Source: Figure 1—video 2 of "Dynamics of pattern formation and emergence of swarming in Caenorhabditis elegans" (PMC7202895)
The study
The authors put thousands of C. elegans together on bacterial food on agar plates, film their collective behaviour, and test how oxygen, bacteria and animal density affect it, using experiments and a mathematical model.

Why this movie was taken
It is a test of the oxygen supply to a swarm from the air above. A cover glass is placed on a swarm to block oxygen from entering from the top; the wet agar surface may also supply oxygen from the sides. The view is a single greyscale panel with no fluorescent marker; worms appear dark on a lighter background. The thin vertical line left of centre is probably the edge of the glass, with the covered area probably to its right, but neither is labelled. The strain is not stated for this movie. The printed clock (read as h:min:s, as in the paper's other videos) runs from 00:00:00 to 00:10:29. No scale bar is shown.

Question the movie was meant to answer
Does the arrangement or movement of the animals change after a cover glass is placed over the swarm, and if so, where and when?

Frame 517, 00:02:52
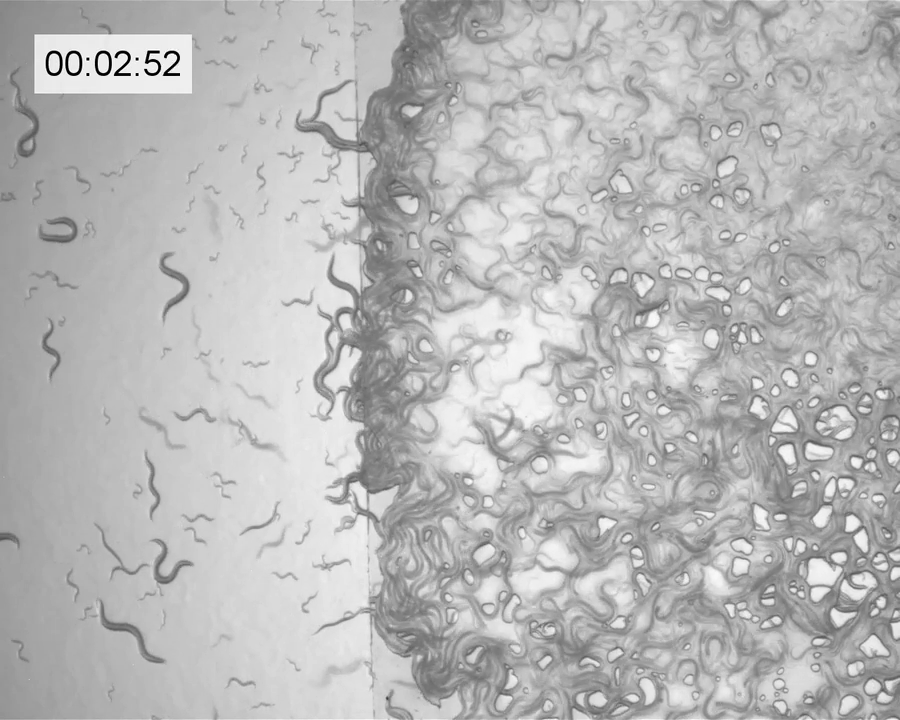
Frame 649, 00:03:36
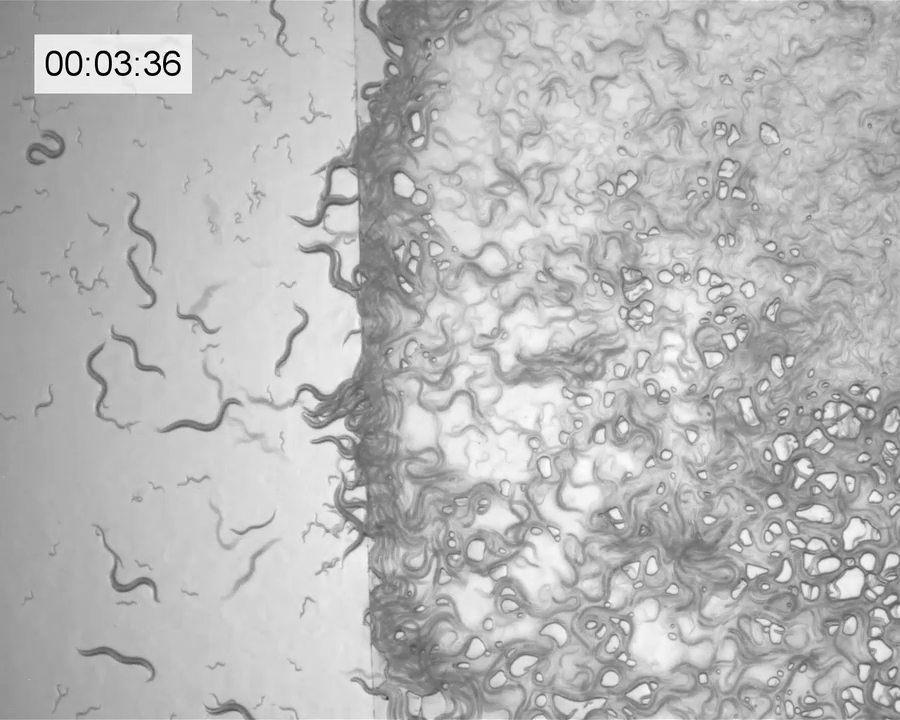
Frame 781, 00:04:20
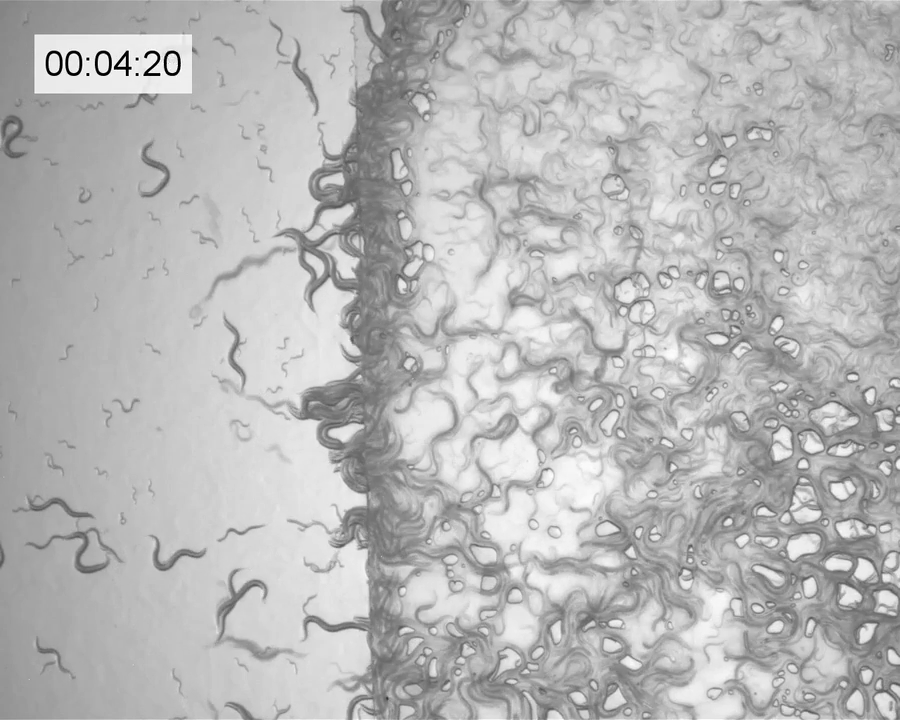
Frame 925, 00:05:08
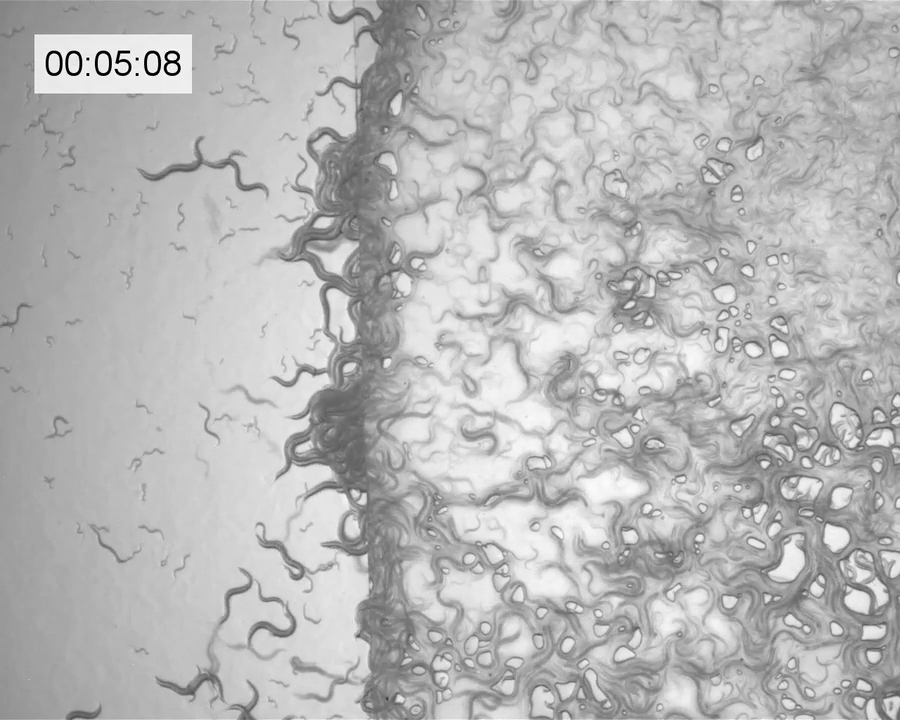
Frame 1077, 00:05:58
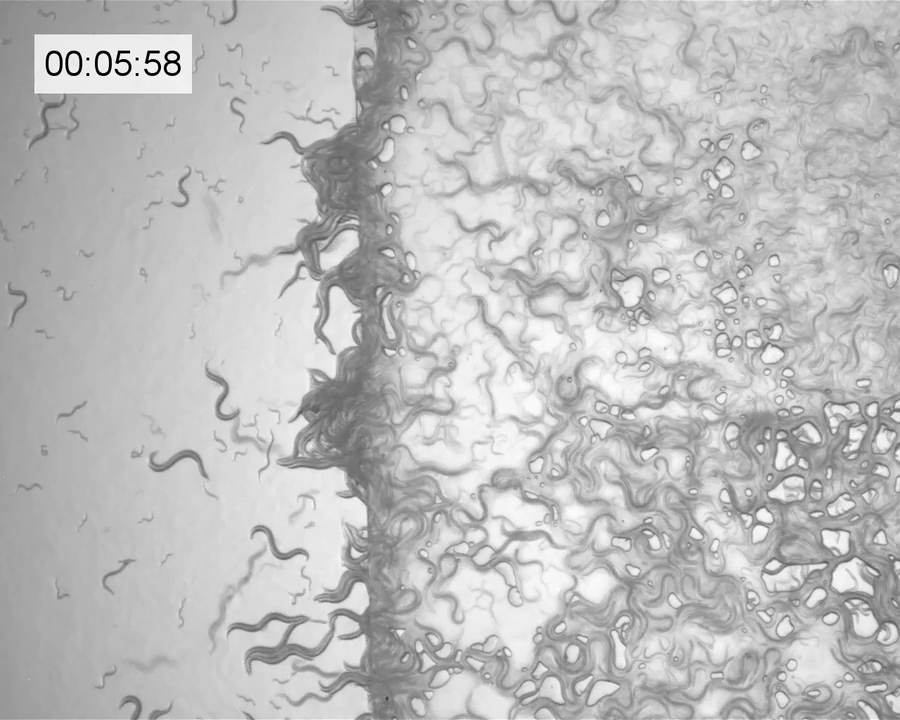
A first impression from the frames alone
The accumulation band migrates through the glass edge instead of settling under it. At 2:52 nearly all of the dense rim lies under the glass. By 5:08 a large part is outside as clumps. By 8:26 to 10:29 the covered part is a thin strip and most of the tufted band projects outside. Animals that simply prefer intermediate oxygen could have stayed just inside the edge. The slow shift may mean that a preferred oxygen level moves outward as the covered side depletes, or that crowded animals outside create their own lowered oxygen. Overflow from a full rim, or easier stacking outside, would look similar. The notes describe the clumps but do not treat the crossing as one slow drift of the whole band.

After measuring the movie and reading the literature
Worm band spills outside the cover glass edge
In the one film of a swarm partly covered with glass, the worm front advances to the glass edge, slows there, and over about seven minutes most of the packed band changes from being under the glass to being in open air.

The tests that would establish a cause are missing: oxygen was not measured in this film, there is no oxygen-permeable cover, no uncovered period and no second cover-glass movie. What follows describes one edge in one movie.

A cover glass over part of a swarm cuts off air from above. The first reader saw the dense band pass from under the glass to outside and proposed a slow migration, perhaps following a preferred oxygen level. I measured density against distance from the fitted glass edge, which moved by no more than one pixel.

The change of sides is real. More dense worms lay outside than inside in 0 of 16 strips at 2:52, 5-7 at 5:08, 10-13 at 8:26 and 15-16 at 10:15, whichever under-glass background was used, including one that brightened with time. The outside share rose from 0.14 to 0.73, or to 0.62-0.66 with other backgrounds.

Drift of the whole band is only partly right. Averaged along the edge, the peak reached the line by about 5:00 and stayed within six pixels. But by strip, at 10:15, 7-9 of 16 peaks lay more than 10 px outside and 7-9 near the line, so neither a fixed peak nor a uniform drift describes the whole edge. The outer half-height stopped about 45 px out from 5:45 while the inner side kept emptying. The front slowed at the edge: in 44 of 54 rows crossing took longer than approach (median 120 against 31 s), although in 17 of 54 the next step was as slow or slower.

The best reading, at about even odds, is that animals leave the covered, probably oxygen-poor area and gather where air is first met. The paper's speed curves and the spread of a swarm in low oxygen agree. A ring round an oxygen-removing agar chunk shifts outward in 12 of 12 sectors, but it also loosens, so this support is indirect. Simple overflow fits poorly because the covered part falls in 14 of 16 strips, though overflow followed by a falling supply is possible. Ordinary swarm advance and a mechanical or capillary effect at the rim are not excluded.

The source already reports accumulation around the glass-air interface, and Figure 2-figure supplement 2 shows the band on both sides with tufts in air; Figure 1 does not show this test. Only the timing, the slowing and the measured change of sides are added. Covered Dictyostelium colonies form an outward-moving ring, so this is a modest new case of a known kind.

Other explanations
1. Overflow of a full covered rim (about 0.2 as main cause; a likely contributor early). For: outside build-up starts when the covered rim is near its fullest (median about 38 of 57 px). Against: the rim then empties, falling in 14/16 strips. Overflow followed by a falling supply is not excluded. Arrival and crossing times correlate weakly (rho 0.44, p=0.085, 16 non-independent strips): undecided.
2. Ordinary forward swarming that needed no glass (about 0.15). For: the front is already moving in frame 1 and there is no uncovered control. Against: it straightens and slows along the line.
3. Easier stacking, meniscus or a mechanical lip at the rim (about 0.1 as main cause). For: the front slows exactly at the edge and clumps are darkest there; the paper itself invokes capillary holding of aggregates. Not testable here; opacity saturates in clumps, so animals cannot be counted.
4. Contrast step of the glass (<0.05 as sole cause): the flip survives four backgrounds, including a changing one, and is visible. It does alter the final peak offset and the exact strip counts.
5. Outside crowds lower their own oxygen: consistent with the paper's model, untested.

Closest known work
Nearest: the source, PMC7202895 (passages and figures opened): same film, accumulation at the interface and band on both sides; left as new are only the timing, the slowing at the edge and the measured change of sides.
PMC8378850 (passages opened): covered Dictyostelium colonies form a dense ring moving outward that follows 0.25% oxygen. Same: outward collective movement caused by a cover. Differs: cells, hours to days, oxygen imaged, ring travels under the cover.
PMC6522220 (passages opened): worm aggregation and swarming; discusses oxygen preference and doubts steep gradients inside clumps; no cover-glass test in the passages read.
PMC12665682 (review, passages opened): summarises the source's oxygen results; no glass edge in the passages read.
PMC6208388 and PMC8650612 (abstract openings only): confined mammary cells and Dictyostelium move toward oxygen.

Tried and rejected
My first conclusion that the peak is pinned to the edge was too strong: it holds for the edge average but for only 7-9 of 16 strips at 10:15. Phase-correlation drift check returned zero everywhere and was given little weight, as fixed illumination may dominate; the edge-line position was used instead. Average peak positions before about 2:00 hit the search limit and were not used. Frame-difference activity fell in the covered interior (50 -> 21) and stayed at 32-45 in the band, but density changes too, so no speed claim. Strip timing did not separate overflow from depletion; one strip's crossing time (67 s) is probably passing worms. The chunk-film ring was measured from hand-set centres; with the centre most displaced some sectors touch the chunk rim.

